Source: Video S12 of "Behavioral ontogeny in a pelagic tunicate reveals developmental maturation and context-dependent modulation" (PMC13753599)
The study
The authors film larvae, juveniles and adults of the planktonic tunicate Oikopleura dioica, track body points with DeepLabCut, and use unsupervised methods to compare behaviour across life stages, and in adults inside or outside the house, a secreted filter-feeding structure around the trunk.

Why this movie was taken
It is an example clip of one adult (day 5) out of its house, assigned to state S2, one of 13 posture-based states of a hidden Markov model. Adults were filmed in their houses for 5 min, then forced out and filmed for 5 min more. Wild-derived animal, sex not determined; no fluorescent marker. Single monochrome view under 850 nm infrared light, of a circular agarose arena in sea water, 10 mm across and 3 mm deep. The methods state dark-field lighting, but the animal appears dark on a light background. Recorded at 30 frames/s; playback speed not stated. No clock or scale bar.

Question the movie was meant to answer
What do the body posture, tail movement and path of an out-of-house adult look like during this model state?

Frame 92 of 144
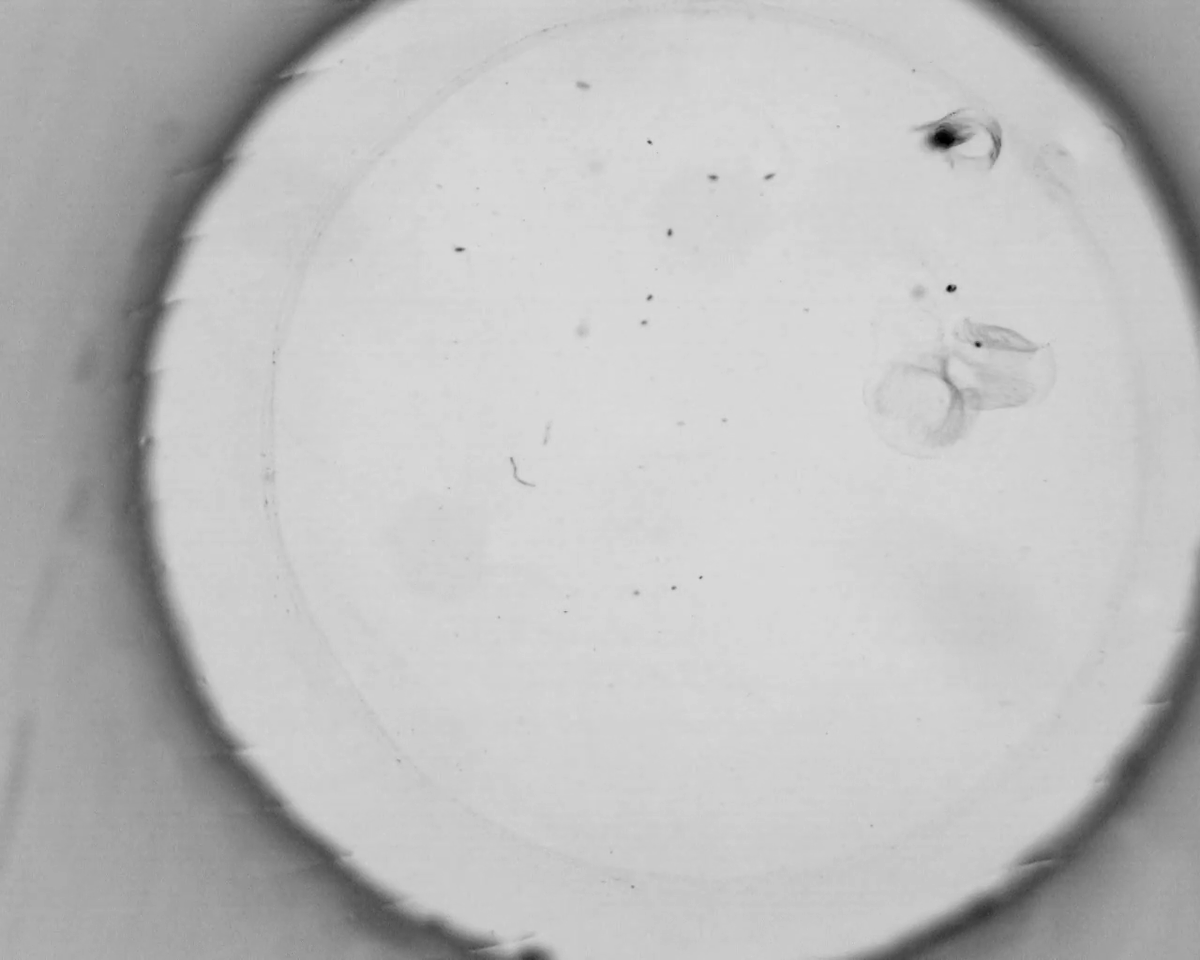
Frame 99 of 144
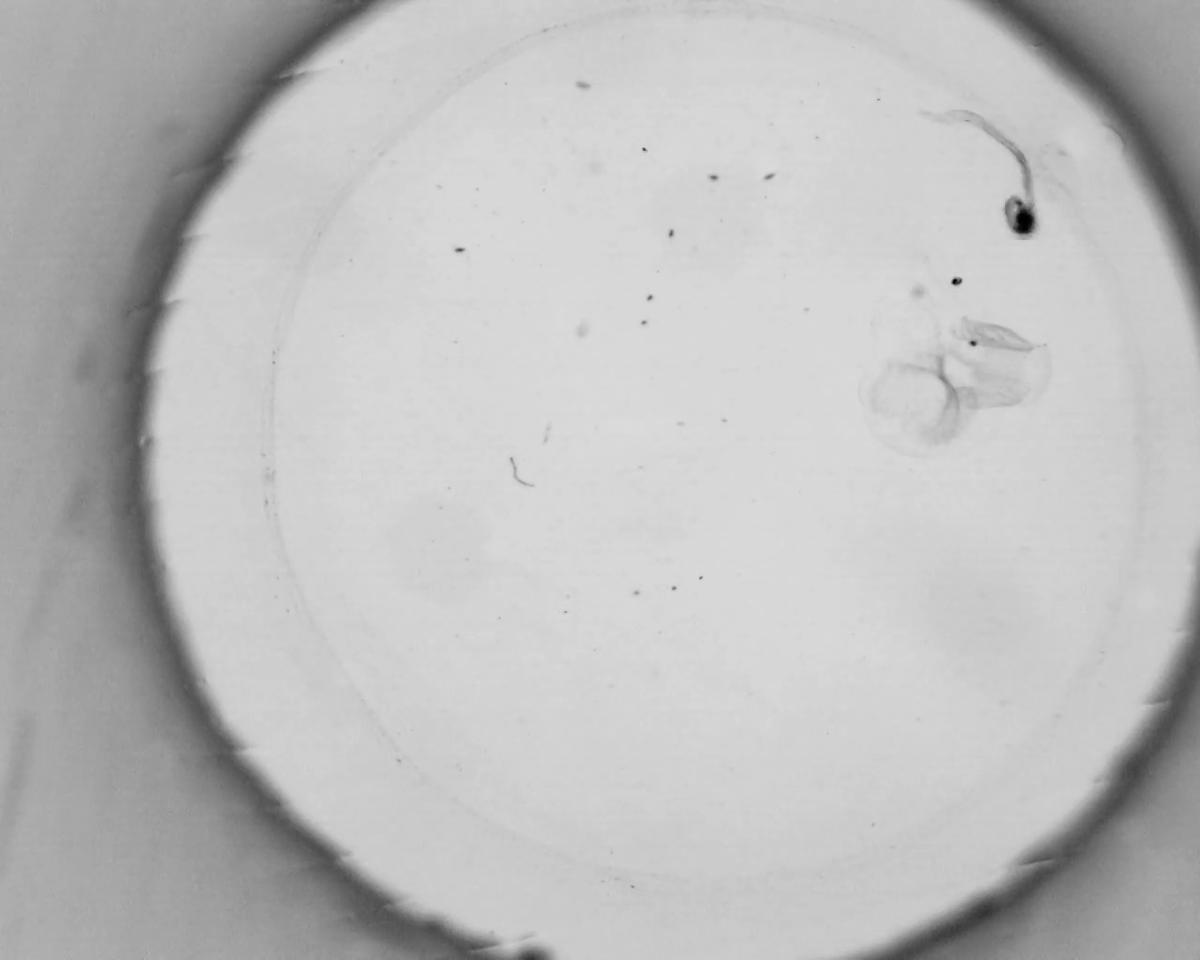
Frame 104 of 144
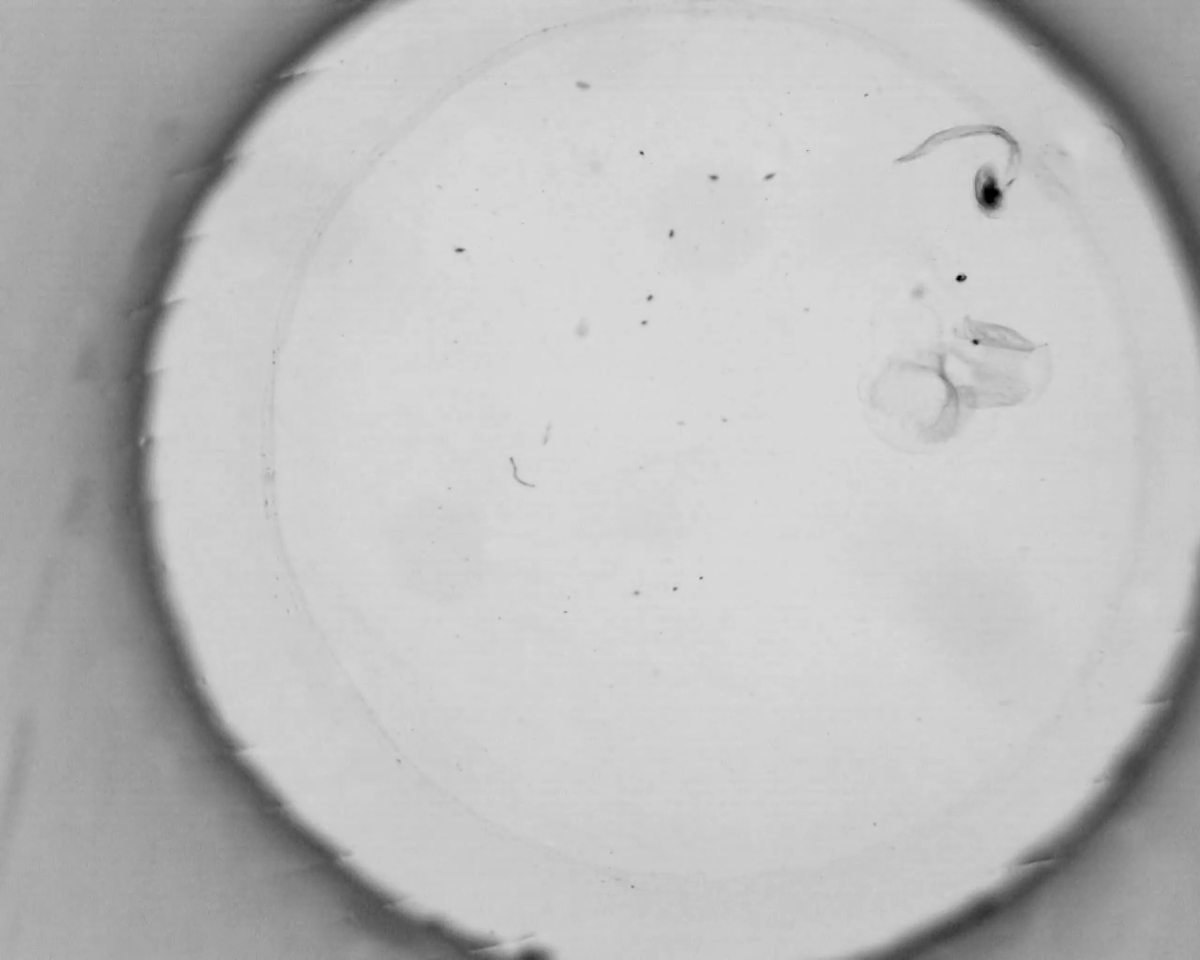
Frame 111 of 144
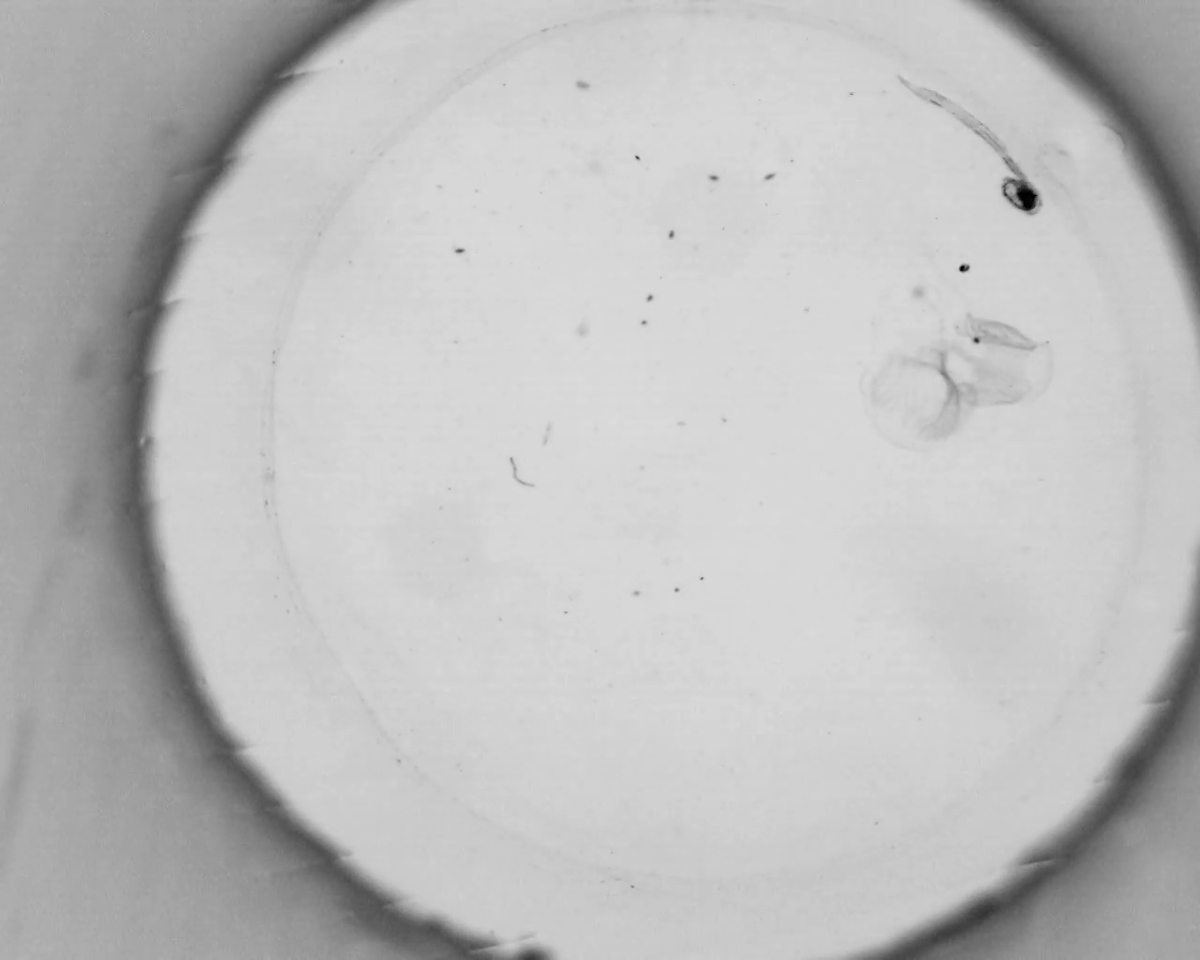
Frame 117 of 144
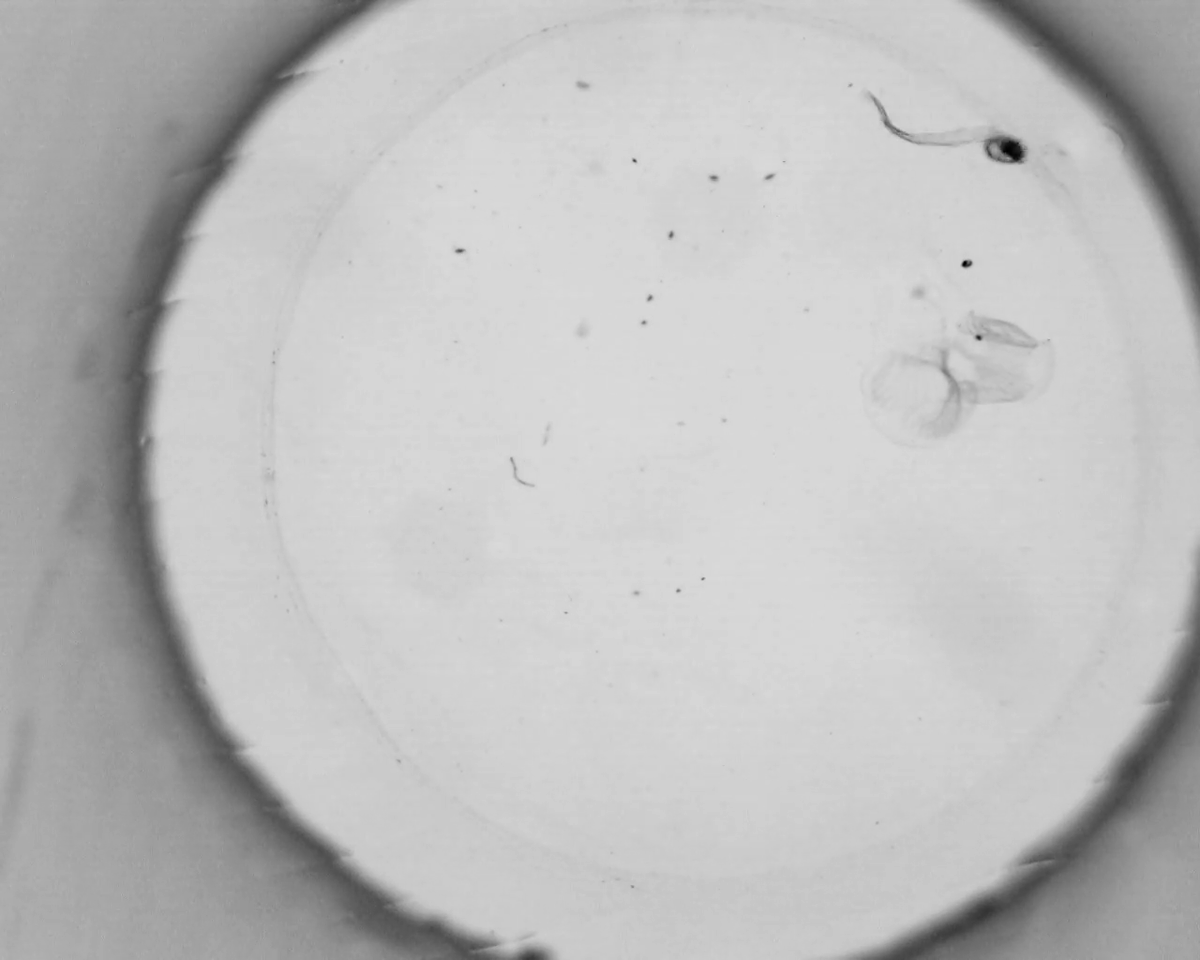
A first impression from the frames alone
Strong strokes in the second bout recur about every 11-13 frames (about 0.4 s), separated by lulls. Seen in frames and logged frame by frame in the notes: the tail coils at about 91-92, coils again at 103, fires a stroke out of rest at 115, snaps into an S out of rest at 128, and swings out of rest at 141. The intervals are 11-12, 12, 13 and 13 frames. The lulls between the last strokes (about 112-114, 125-127 and 138-140) are also about 13 frames apart. Inference: a slow burst-timing process near 2.3-2.7 Hz (if playback is real time) may gate the faster tail beat, perhaps slowing slightly, so the bout may not be a string of independent flicks. The notes describe these events singly and do not report the spacing. Caution: only five events, picked after the fact. Smaller strokes occur within cycles (a full coil at 118, flicks at 122 and 124), and the bout onset at 85 does not fit the series.

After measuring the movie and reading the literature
Tail bursts and brief lulls, no proven rhythm
One house-less larvacean ends its swim bout with three tail-beating bursts that start 13 video frames apart after near-stops, but only 3 of the 5 proposed strokes follow such a stop, so two equal intervals in one animal do not show a rhythm.

The test that would decide this, burst intervals over the full 5 min recordings at a high frame rate, could not be run. What follows rests on one animal and one bout.

The animal is a house-less adult Oikopleura near the arena edge, starting a second swim bout at frame 85. The first reader proposed five strong strokes every 11-13 frames, separated by lulls, and a slow oscillator behind them.

Three of the five strokes do follow a lull. Movement nearly stops at frames 114, 127 and 140 and restarts at 115, 128 and 141. The trunk moves about 1-2.5 pixels per frame there, against tens during strokes. A passive mote slows in the two lulls where it can be read, so those are real pauses in thrust, not a tail frozen by the frame rate. Between lulls the tail often flips from frame to frame and its swing fades.

Two of the five, at 91-92 and 103, sit inside continuous beating. Motion in 85-114 shows no repeat at 12-14 frames (0.06-0.07), while 85-144 gives 0.43 at 13, so the last part carries the peak. Counting every trunk-speed peak gives intervals of 2 to 11 frames. An extra dip at 135 interrupts the late series, and the earlier bout has no internal lull.

Some measurements favour the reader. Trunk speed is weakly correlated at lag 13 even in 85-114 (0.21), the mote slows around 103, and the whole-bout motion peak beats a simple noise model (P=0.002, chosen after looking). Yet two exactly equal intervals occur in about 6% of draws from an irregular model. A pacemaker is possible but not shown.

Other movies do not rescue it: 0 of 2 testable clips clearly repeat the pattern. In S13 the motion signal dips every 11-16 frames, but the trunk keeps gliding and the tail is a blur. I suspect camera aliasing; this is untested, and slower gliding in two dips leaves real weakening open. S5 has too few active frames. S3 and S4 came only every eighth frame.

The paper describes episodic bursts outside the house, but I found no burst spacing in the passages and supplement text read or in Figs S1, S5 and S9. Figs S2-S4, S7 and S8 and the main figures were not seen. Intermittent tail arrests of O. dioica are known inside the house (PMC10688231). Three short free-swimming bursts are most simply a small case of intermittent swimming.

A caution: tail motion here approaches what 30 frames/s can resolve, so slow rhythms from frame differences need checking against trunk or water motion.

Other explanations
1. Slow burst oscillator near 2.3 Hz gating the tail beat (about 12%). For: equal 13-frame intervals, mote dip near 103, weak lag-13 trunk-speed autocorrelation. Against: no motion lull in 85-109 or bout 1, an extra dip at 135, only two lull intervals, no lag 8-20 peak in S13 (max -0.06).
2. Stroboscopic alias of a fast beat against 30 frames/s (about 5% for the main lulls). For: near frame-to-frame alternation. Against: the trunk (3 of 3 lulls) and the passive mote (2 of 2 readable) slow strongly, which aliasing cannot produce. For S13's troughs alias is my preferred but untested reading: the trunk moves 4-8 px/frame through them with a blurred tail. Against it, trunk speed is low (about 4 px/frame) in the 142-149 and 171-176 troughs, so real weakening of the beat is not excluded, and their spacing (mean about 14 frames) resembles the main movie's.
3. Out-of-plane tilt or wall contact interrupting strokes (about 6%): foreshortened, out-of-focus tail at 131-140. It could set the third burst; one view cannot separate it.
4. Encoding effect (about 1%): whole-frame noise spikes near 8, 26, 44-45, 62, 80-81, 118 do not match 114, 127, 140.

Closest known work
Nearest opened: PMC10688231 (passages). O. dioica tail beating in the house is punctuated by intermittent arrests (one sequence at about 0.05-0.30 s); feeding beat 2.96-10.82 beats/s at 5-25 C in day-1 animals. Same: beating broken by brief arrests. Differs: in-house feeding; free swimming was one individual, with no burst interval in the passages read. Left as new: only three late bursts 13 frames apart in one free-swimming adult.
PMC2822779 (opened; passages): Ciona larvae, alternating beats 10-40 Hz from the motor ganglion. Same: a fast tunicate tail rhythm at or above what 30 frames/s resolves. Differs: other species and stage, no slow gating found in passages.
PMC6382837 (not opened; abstract opening): behavioural repertoire of Ciona larvae.
PMC7029186 (not opened; abstract opening): zebrafish burst and beat-and-glide swimming, a general analogue.

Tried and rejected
Tail-reach segmentation failed because the dark arena edge won; discarded with its speed trace. S13 trough spacing looked like a replication but the animal kept moving through the troughs and autocorrelation shows no peak at lags 8-20 (max -0.06, P=0.96); a real weakening of the beat there is not excluded. S3 and S4 are subsampled 1 in 8. Alias, encoder spikes and blur were considered for the main lulls and judged unlikely. Mote track after about 137 rejected. Surrogate tests are simple, post hoc and model dependent. Not run: full 5 min recordings, high-speed video, supplement pages S2-S4, S7, S8.

